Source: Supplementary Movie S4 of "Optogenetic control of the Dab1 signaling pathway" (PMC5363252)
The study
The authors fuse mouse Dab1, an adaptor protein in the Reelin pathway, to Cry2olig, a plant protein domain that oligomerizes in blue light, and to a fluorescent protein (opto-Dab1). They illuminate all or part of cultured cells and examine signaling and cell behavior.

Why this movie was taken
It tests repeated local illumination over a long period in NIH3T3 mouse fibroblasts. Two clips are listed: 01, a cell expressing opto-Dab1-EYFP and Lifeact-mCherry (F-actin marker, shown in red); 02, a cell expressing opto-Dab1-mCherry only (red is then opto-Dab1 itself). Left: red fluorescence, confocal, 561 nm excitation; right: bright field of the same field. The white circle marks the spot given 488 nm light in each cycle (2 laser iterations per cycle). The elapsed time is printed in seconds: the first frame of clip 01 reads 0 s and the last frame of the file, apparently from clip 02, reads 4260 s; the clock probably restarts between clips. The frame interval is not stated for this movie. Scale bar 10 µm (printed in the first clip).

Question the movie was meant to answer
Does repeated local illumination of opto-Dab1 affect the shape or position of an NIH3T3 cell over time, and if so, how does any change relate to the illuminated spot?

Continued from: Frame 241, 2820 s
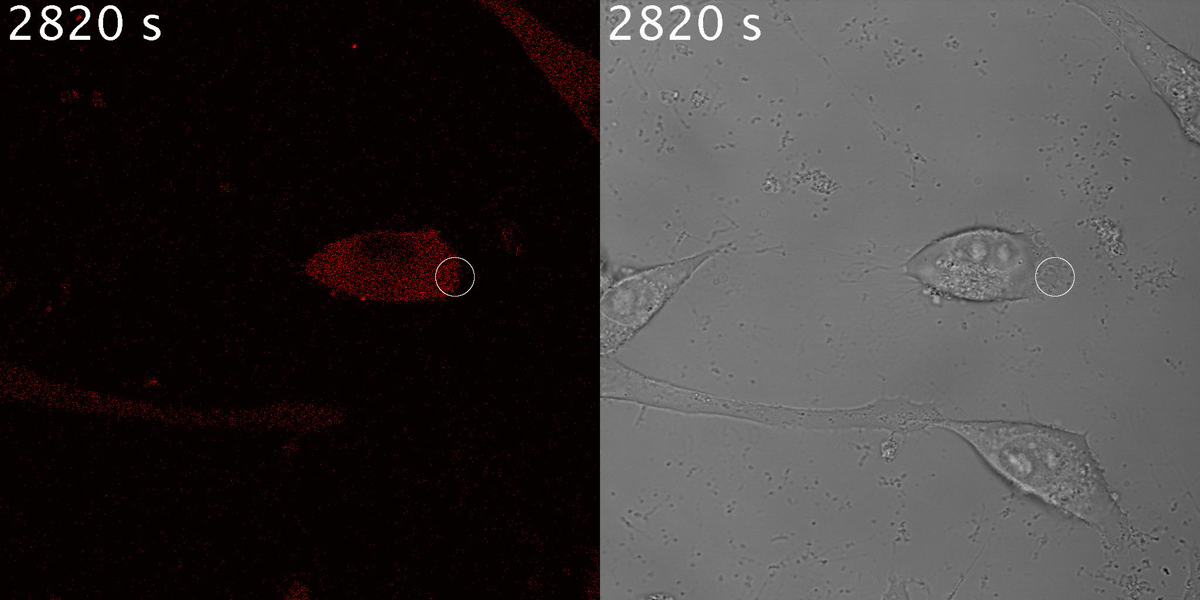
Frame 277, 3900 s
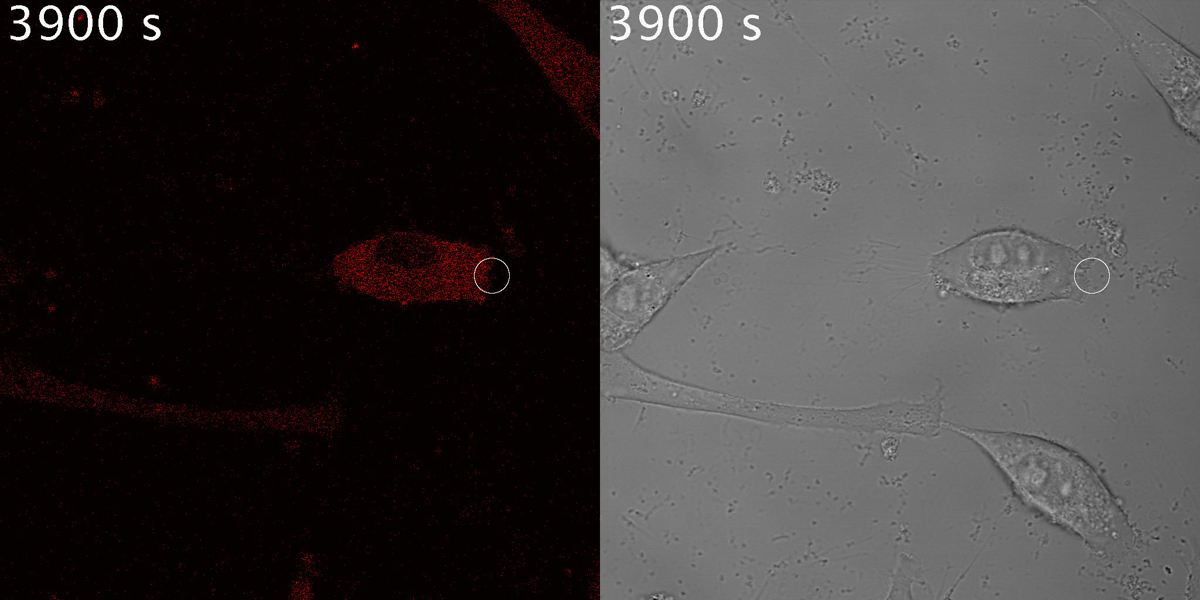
The fibroblast settles into a steady crawl, its front and rear advancing almost together by about a sixth of a cell length. Cell length barely changes, so protrusion and rear release now look coupled rather than alternating. The rear blunts and leaves fine strands, probably retraction fibres, as contraction peels adhesions gradually. The nucleus keeps pace with the rear, moving about 5 µm. Toward 3900 s the front slows while the rear keeps drawing in.

The front twice fills a stationary circle, at 3000–3180 s and 3360–3720 s, while its unlit corner collapses by 3540 s. Protrusion is therefore more biased toward the spot than in the last interval, consistent with local Dab1-driven Rac activity, though the front is broad again by 3900 s. Opto-Dab1 shows no clusters or lasting tip enrichment.

The unlit process weakly carrying opto-Dab1 now stalls and flares, which favours a light effect. However, the spindle-shaped neighbour's nucleus shifts comparably, and another unlit opto-Dab1-positive process extends into the field, so spontaneous motility remains possible.

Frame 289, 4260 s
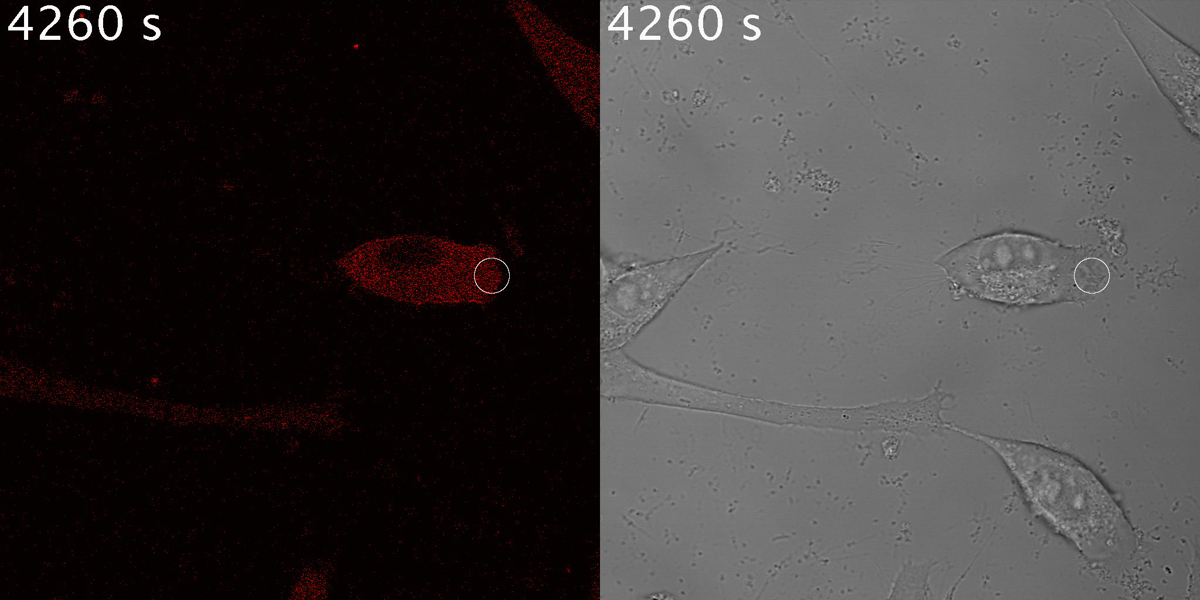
The fibroblast switches back to slightly front-led crawling: its margin advances into the stationary circle, from barely overlapping it to filling most of it by 4260 s, while the rear moves less and the cell lengthens slightly. Most of this gain comes in one burst at about 3960–4140 s. The blunt rear tapers to a point, probably as contraction peels remaining adhesions, and the nucleus edges forward. The margin now bulges most at the lit spot, by about 3 µm, while flanks on either side gain roughly half as much, the bias expected if clustered Dab1 locally drives Rac-dependent actin assembly. The bulge is faint in bright field, so it is probably thin, spread cytoplasm. Opto-Dab1 enters it without visible clusters or a clear excess.

The unlit process again holds its place while its end splays, but the spindle-shaped neighbour's nucleus moves about 4 µm, farther than the target's. Unlit motility is therefore substantial. Across the clip, protrusion repeatedly occupies fixed lit spots and the body follows, supporting light-biased migration along an existing axis, but without a matched unlit or Dab1-free control this is not proof.

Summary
Opto-Dab1 should oligomerize in blue light and, as Reelin does, promote Dab1 phosphorylation and signaling to actin and adhesion; this signaling was not visible here, but opto-Dab1 accumulation at the light was.

In clip 01, the fibroblast built Lifeact-rich folds at its lit tip by 480 s, inside a spot not yet moved, and a ruffled knob by 1056 s. The tip then extended into a long, thin arm, about 23 µm beyond its start by 2736 s, while the rear adhesion held and the nucleus slipped slightly rearward. From about 3504 s the rear yielded in steps, and nucleus and cytoplasm followed the front through 5616 s.

In clip 02, opto-Dab1 concentrated at the lit spot, reaching about 1.7 times the rear cytoplasm by 1230 s, as the front broadened. The tail snapped in by about 15 µm between 1230 and 1290 s, and the spindle became a compact oval. It then crawled with alternating, later coupled, rear retraction and front advance. By 4260 s its front had gained roughly 28 µm, its nucleus about 32 µm and its rear about 50 µm, so the cell ended markedly shorter.

Both cells therefore protruded first and translocated after rear release, probably through traction and actomyosin contraction.

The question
The movie answers partly. Both illuminated fibroblasts changed shape and moved toward the lit end: clip 01 at 0, 2736 and 4464–5616 s; clip 02 at 0, 1740 and 4260 s. The strongest spatial evidence is what arose in stationary circles: local actin build-up to 528 s and front advance from 3504 s in clip 01; opto-Dab1 accumulation to 1230 s, and protrusion at 3360–3720 s and up to 4260 s, in clip 02.

Causation remains open. The circle was repeatedly moved forward, movement largely followed the existing axis, clip 01's tip kept extending past a spot placed beside it at 1104–1392 s, and clip 02's front did not always favour the spot. In clip 02 the unlit spindle-shaped neighbour, without detectable opto-Dab1, shifted its nucleus by about 19 µm. No Dab1-free illuminated fibroblast or reversed-spot test is shown. The study's COS7 movies are a partial control: opto-Dab1 gathers at the spot and the edge protrudes (S1), while the opto-Dab15F mutant gathers without protrusion (S3).

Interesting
First, rear release lagged protrusion: stepwise from about 3504 s in clip 01, abrupt at 1230–1290 s in clip 02. The front may load tension until rear adhesions fail. The order is clear, the cause uncertain. Traction microscopy with a paxillin marker, and myosin II inhibition, would test this.

Second, in clip 01 a Lifeact-rich shoulder travelled along the arm toward the tip from about 3552 s, starting outside the current spot and followed by broader cytoplasm. It could be a moving zone of actin assembly or the front of cytoplasm filling the arm. I am confident of the movement, not the mechanism. Imaging Lifeact with a volume dye, with and without Arp2/3 inhibition, would separate these.

Third, when clip 02's circle moved ahead at 1260 s, the opto-Dab1 patch stayed at the old lit site and faded by about 1740 s, as reversible recruitment to the membrane would. Enrichment was slight or absent later, yet the cell kept crawling, so small oligomers may suffice or established polarity may carry it on. I am fairly confident of the recruitment, less of its role. TIRF imaging with a volume dye, and opto-Dab15F in the same NIH3T3 assay, would test both.

